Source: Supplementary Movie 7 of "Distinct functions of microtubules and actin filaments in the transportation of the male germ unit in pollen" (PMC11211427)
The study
In Arabidopsis thaliana, a pollen grain's vegetative nucleus and two sperm cells form the male germ unit, which is carried in the pollen tube. The authors image microtubules, actin filaments and this unit in living pollen grains and tubes, and use inhibitors and motor-protein mutants to test what each cytoskeletal system does in its movement.

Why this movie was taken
It belongs to the part on the actomyosin system. It shows one germinating pollen grain from a cross of a Lifeact-mCherry line (actin filaments) with an H2B-GFP line (vegetative nucleus); no inhibitor is mentioned for this movie. Three panels show the same grain: magenta (left, Lifeact-mCherry), green (middle, H2B-GFP) and merge (right); the colour assignment is inferred from the markers. Confocal imaging. The printed clock runs from 0 to 840 s, about 30 s per distinct frame; 0 s is 10 min after the grains were placed on germination medium. Scale bar 5 µm.

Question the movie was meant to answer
How are the actin filaments arranged, and does the vegetative nucleus change position, while the grain germinates?

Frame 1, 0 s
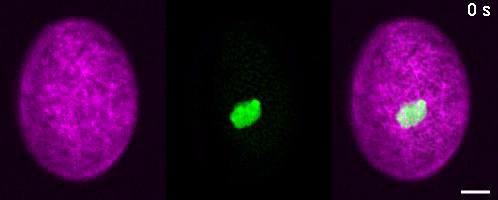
The vegetative cell of this Arabidopsis pollen grain is preparing to germinate, but it has not yet visibly chosen a site for its tube. It encloses two sperm cells, unlabelled here, which together with its own vegetative nucleus form the male germ unit. In other pollen work, germination involves local wall loosening, actin reorganisation and targeted vesicle delivery at one site; many species use a preformed aperture, whereas the Arabidopsis tube breaks directly through the outer wall (PMC4404733), so shape alone does not reveal the site in advance. Myosins then carry organelles along actin bundles, and the male germ unit is eventually delivered into the tube. Lifeact-mCherry reports actin filaments and H2B-GFP reports vegetative-nucleus chromatin, so the movie can test whether actin rearrangement and nuclear movement go together. Without an inhibitor, it can show their correlation but not that actomyosin drives the nucleus.

Ten minutes after plating, the grain is still a smooth ellipsoid about 20 by 28 µm with no tube bulge. Lifeact marks a fine, mottled meshwork throughout the cytoplasm, with no clear thick cables or concentration at one pole, although diffuse unbound probe may hide some filaments. The vegetative nucleus, about 5 µm long, lies near the grain's middle, away from the cell edge. Its lobed outline, with a small bright knob at one end, probably reflects the irregular shape typical of this nucleus, possibly with locally dense chromatin. A single frame cannot tell whether it is held or moving.

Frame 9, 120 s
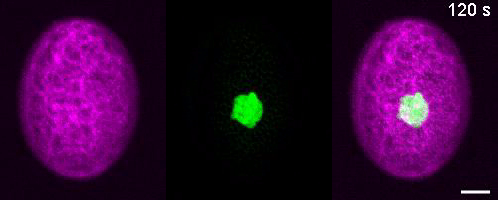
The vegetative cell is remodelling its actin without yet polarising, and its nucleus is changing shape rather than travelling. Within the first 30 s the nucleus goes from an elongated to a rounder profile. By 90 to 120 s it is angular, with short points on its side and lower edge, while the original knob persists. Its centre shifts only about half a micrometre, too little to count as directed transport. The points suggest local pulling or pushing on a flexible envelope, probably through the surrounding cytoskeleton, but rotation or a change of focus could also alter the profile and make it look larger.

Lifeact now picks out curved filaments and small loops, clearest at 60 and 120 s, in an arrangement that differs at each time point. The network is therefore probably turning over or being carried by streaming faster than the 30 s sampling can follow. The loops may be actin skirting unlabelled organelles. No lasting polar focus or tube bulge has formed.

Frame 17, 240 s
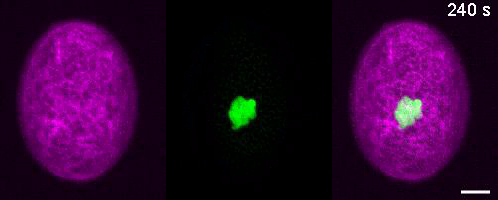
The vegetative cell keeps reworking its actin without breaking symmetry, and its nucleus is deformed and probably turned in place rather than carried away. By 150 s the nucleus has a narrower, oblique profile, with the original knob at one end and a blunt tail at the other. Both persist to 240 s, while the line joining them tilts modestly toward the grain's long axis. Allowing for slight drift of the grain, the nuclear centre moves less than 1 µm. The lasting tail suggests a sustained local pull or constraint on the envelope, but the smaller profile could equally reflect tilting or a change of focus.

The Lifeact-marked loops give way to a finer mesh by 180 s. At 210 s short, straighter strands appear toward one end of the grain, and another lies lengthwise in the mid-grain, stopping just short of the nucleus's knob end. By 240 s a 4 µm lengthwise strand lies near the first group's place. These may be small bundles forming or moving into focus. Along the nuclear rim, Lifeact is repeatedly brightest on the tail side, with a distinct patch beside the tail at 240 s, so actin could be what holds it there; contact in one optical plane does not show attachment. With no actin focus or bulge at the edge, the germination site cannot yet be called.

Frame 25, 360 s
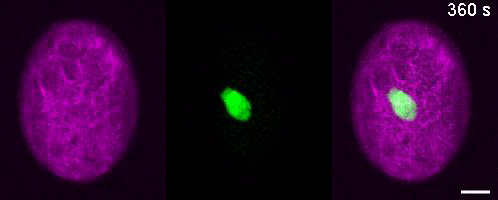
The vegetative nucleus now begins to shift as well as turn, while the vegetative cell gathers part of its actin into longer bundles and starts to enrich one side of the grain. The nuclear knob blends into a rounded end by 300 s, and the tail swings round with the body, so the long axis passes through the grain's axis to tilt the opposite way. This ordered sequence favours real rotation over focus change. The nuclear centre moves about 1.7 µm, first lengthwise past its earlier range, mostly by 300 s, then sideways in the last 30 s as the nucleus becomes a smoother ellipse with a blunt leading tip.

Lifeact marks a bent bundle several micrometres long on the flank ahead of the nucleus at 330 s, then shorter streaks and round, actin-bordered dark areas, probably organelles, by 360 s. It also forms bright clusters on the opposite side of the grain, near the pole the nucleus first moved toward, at 300 and 360 s; that side is now about 10 to 15% brighter than its mirror side. The nucleus thus first moves toward that pole, then sideways toward the bundles and away from the clusters, so no single actin structure predicts its path. Actomyosin pulling or streaming could explain the motion, but no filament visibly attaches, and microtubules are unlabelled. The bundles are short-lived, and no tube bulge has formed.

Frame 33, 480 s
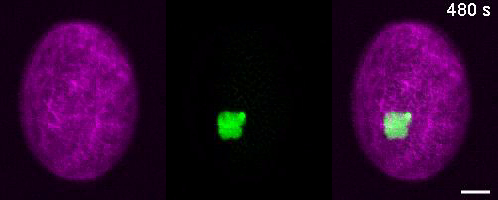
The vegetative nucleus now reverses and travels in earnest, then nearly stops. Having edged toward one pole, it turns back and moves about 3.7 µm, mostly along the grain's long axis into the other half: about 1.7 µm in the first 30 s, about 1 µm in each of the next two intervals, then under 0.5 µm. The reversal suggests competing pulls or a change in local streaming rather than one steady track. Even the fastest net rate, about 0.06 µm/s, is far below the roughly 5 µm/s of an Arabidopsis myosin XI in vitro (PMC8873201), so opposing forces or drag may limit it, although shorter back-and-forth steps would be missed at 30 s sampling. Its smooth ellipse becomes lobed, with a bright knob on the trailing side by 420 s and deep notches by 450 s, suggesting uneven forces on a pliable envelope. The knob then swings to a corner, probably by turning in place.

Lifeact meanwhile marks an actin patch at the cell edge on the side that had begun to brighten. It appears by 390 s, peaks at 420 s and dims by 480 s, though about half of its excess over the earlier edge level remains; no bulge forms. It may be a tentative polar site. The nucleus moves away from it, so bright actin alone does not predict direction. Fine strands beside the nucleus at 480 s show no clear attachment.

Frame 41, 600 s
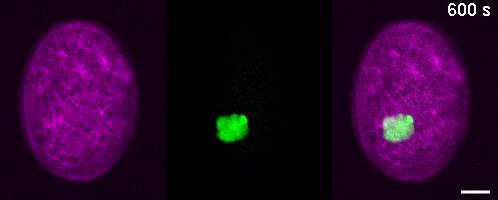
The vegetative nucleus has stopped travelling and is being reshaped almost in place. Its centre goes about 1 µm further lengthwise by 540 s, then recovers about half of that. Meanwhile its blocky profile stretches obliquely into a blunt taper at 510 s, becomes broad and angular, and ends wider across the grain than along it. The bright knob stays on the side facing the grain's middle, so wholesale tumbling is unlikely. Probably the nucleus is held between opposing pulls or confined by surrounding cytoplasm, though slight tilting could contribute.

The actin network stays active: Lifeact marks a central focus at 510 s, then by 570 s finger-like loops at the pole away from the nucleus and a curved bundle nearby, both replaced by scattered patches at 600 s. The flank patch has not been lost. At 510 and 540 s its place stays about a fifth brighter than the mirror edge, and Lifeact strengthens there again at 570 to 600 s. The vegetative cell thus seems to keep a weak, fluctuating polarity at this flank. The edge there shows no definite bulge, and the nucleus is not approaching it.

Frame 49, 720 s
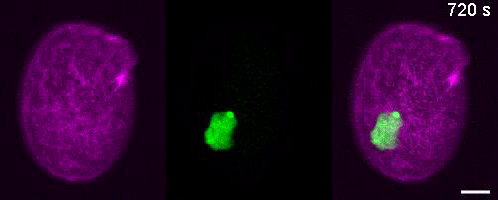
The vegetative cell has now broken symmetry: the wall yields and a low bulge, probably the emerging pollen tube, pushes out about 1.5 µm between 660 and 690 s on the flank where Lifeact had been brighter since about 390 s, then advances little by 720 s. The earlier actin patch thus marked the germination region, although it dimmed at 660 s just before the bulge appeared, and its 420 s peak lay at one base of the bulge rather than under its tip. By 720 s Lifeact is concentrated at the bulge's two shoulders, most strongly as a wedge at that same base with a short streak pointing inward. This may be a collar of bundles guiding vesicles, with turgor probably driving the outgrowth; in other Arabidopsis grains bulging also looked turgor-driven and came before heavy vesicle build-up at the tip (PMC4404733).

The vegetative nucleus does not head there. It moves nearly 2 µm sideways toward the opposite flank, while its profile becomes oblique, then star-shaped, then elongated lengthwise and larger, which probably includes some tilt. Its knob keeps facing the grain's middle. At 660 s Lifeact is strikingly bright against the knob end, with a strand leading from there toward mid-grain, and a short strand points away from the knob at 690 s. Actin may therefore pull or hold that end, but one plane cannot prove attachment, and the nucleus moves the other way. Germination thus begins without nuclear approach to the site.

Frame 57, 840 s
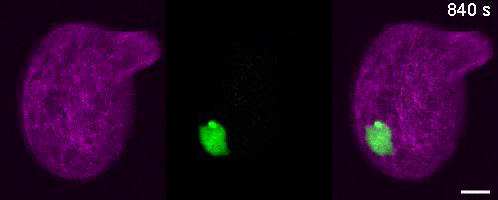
The vegetative cell now turns the bulge into a short pollen tube, while its nucleus drifts farther from it. The tip advances about 4 µm in 120 s, fastest between 780 and 810 s, probably through turgor-driven yielding and delivery of new wall material. Lifeact first marks a bundle running about 4 µm inward from the wedge at 750 s. The wedge and bundle then disperse by 780 s, so the suspected collar was transient. By 810 s finer strands converge on the tube base and continue into it, consistent with tracks for cargo entering the tube, and a mesh remains in the grain.

The vegetative nucleus moves nearly 2 µm toward the opposite flank and far pole, becoming notched at 780 s and growing a thin trailing tail at 810 s that shortens by 840 s. A local tether, perhaps the unlabelled sperm cells, may hold that tail. The knob shifts across the nuclear end, probably as the nucleus turns. The nucleus is thus mobile, but actin entering the tube does not immediately draw it in. That is expected at this stage: the tube is only about 6 µm long, whereas in other Arabidopsis work the nucleus stays in the tube only once it reaches about 35 µm (cited in PMC4404733).

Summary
As an Arabidopsis pollen grain prepares to germinate, its vegetative cell keeps rebuilding its actin network and eventually commits to one tube site. Its nucleus moves within that active cytoplasm. From 0 to 240 s, Lifeact-mCherry reports a changing mesh with short-lived loops and strands, while the H2B-GFP nucleus deforms and turns nearly in place. From 240 to 360 s, longer actin bundles appear and the nucleus rotates and edges toward one pole. It then reverses, travels about 3.7 µm, mainly lengthwise, by 480 s and pauses until about 600 s, still changing shape. Lifeact builds up at one flank from about 390 s, peaks at 420 s, dims without vanishing and strengthens again by 600 s. A bulge emerges there between 660 and 690 s, and by 840 s it is a short tube, about 6 µm long, with fine actin strands reaching into it. Turgor and vesicle delivery probably drive this growth. The nucleus moves toward the opposite flank, ending about 6.5 µm from its start. It does not enter the tube.

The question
The movie answers this partly. Actin forms a mesh through the grain with transient loops and bundles (0 to 600 s) and a fluctuating patch at the future tube flank (from 390 s), gathers at the bulge's shoulders (720 s), and then sends finer strands into the tube (810 to 840 s). The vegetative nucleus clearly changes position: little by 240 s, strongly from 360 to 480 s, and again from 600 to 840 s, while the grain body stays nearly in place. Whether actin moves it remains open. Bright actin sometimes lies against the nucleus, most clearly at its knob end at 660 s, but attachment is not shown, microtubules are unlabelled, and there is no inhibitor. In the study's oryzalin-treated grain (Supplementary Movie 2), the nucleus still travels more than 10 µm, so nuclear travel in a grain does not seem to need intact microtubules. One grain in a single apparent optical plane at 30 s intervals also misses fast filament dynamics and movement in depth.

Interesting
First, the nucleus ends farther from the tube site, about 19 µm against 12 µm at the start. Early movement may be undirected, with guidance into the tube starting later; other work places lasting nuclear entry at a tube length of about 35 µm (cited in PMC4404733). The untreated grain in Supplementary Movie 2 also shows several micrometres of nuclear movement without approach to its tube. Many grains could be tracked until nuclear entry, with and without latrunculin B or in myosin XI mutants.

Second, actin brightens at the future tube flank about four to five minutes before the bulge, then fluctuates. Supplementary Movie 1 shows a similar flank patch roughly 20 min before its tube emerges. This could be a polarity site before commitment. It contrasts with a study in which 35 of 38 grains gathered actin opposite the future site (PMC4404733), perhaps because of different imaging planes or conditions. I am moderately confident. Co-imaging Lifeact with an active ROP reporter, and counting patches that fail, would test it.

Third, the nucleus forms points, notches and a tail while keeping a bright knob, which is distinct and round at 840 s. The deformation suggests local pulls on a pliable envelope; the knob may be dense chromatin or an envelope lobe. Confidence is low, because tilting alters profiles. Fast z-stacks with envelope and sperm markers, compared with *wit1 wit2* mutants, whose nuclear transport is impaired (PMC8062503), could distinguish these.

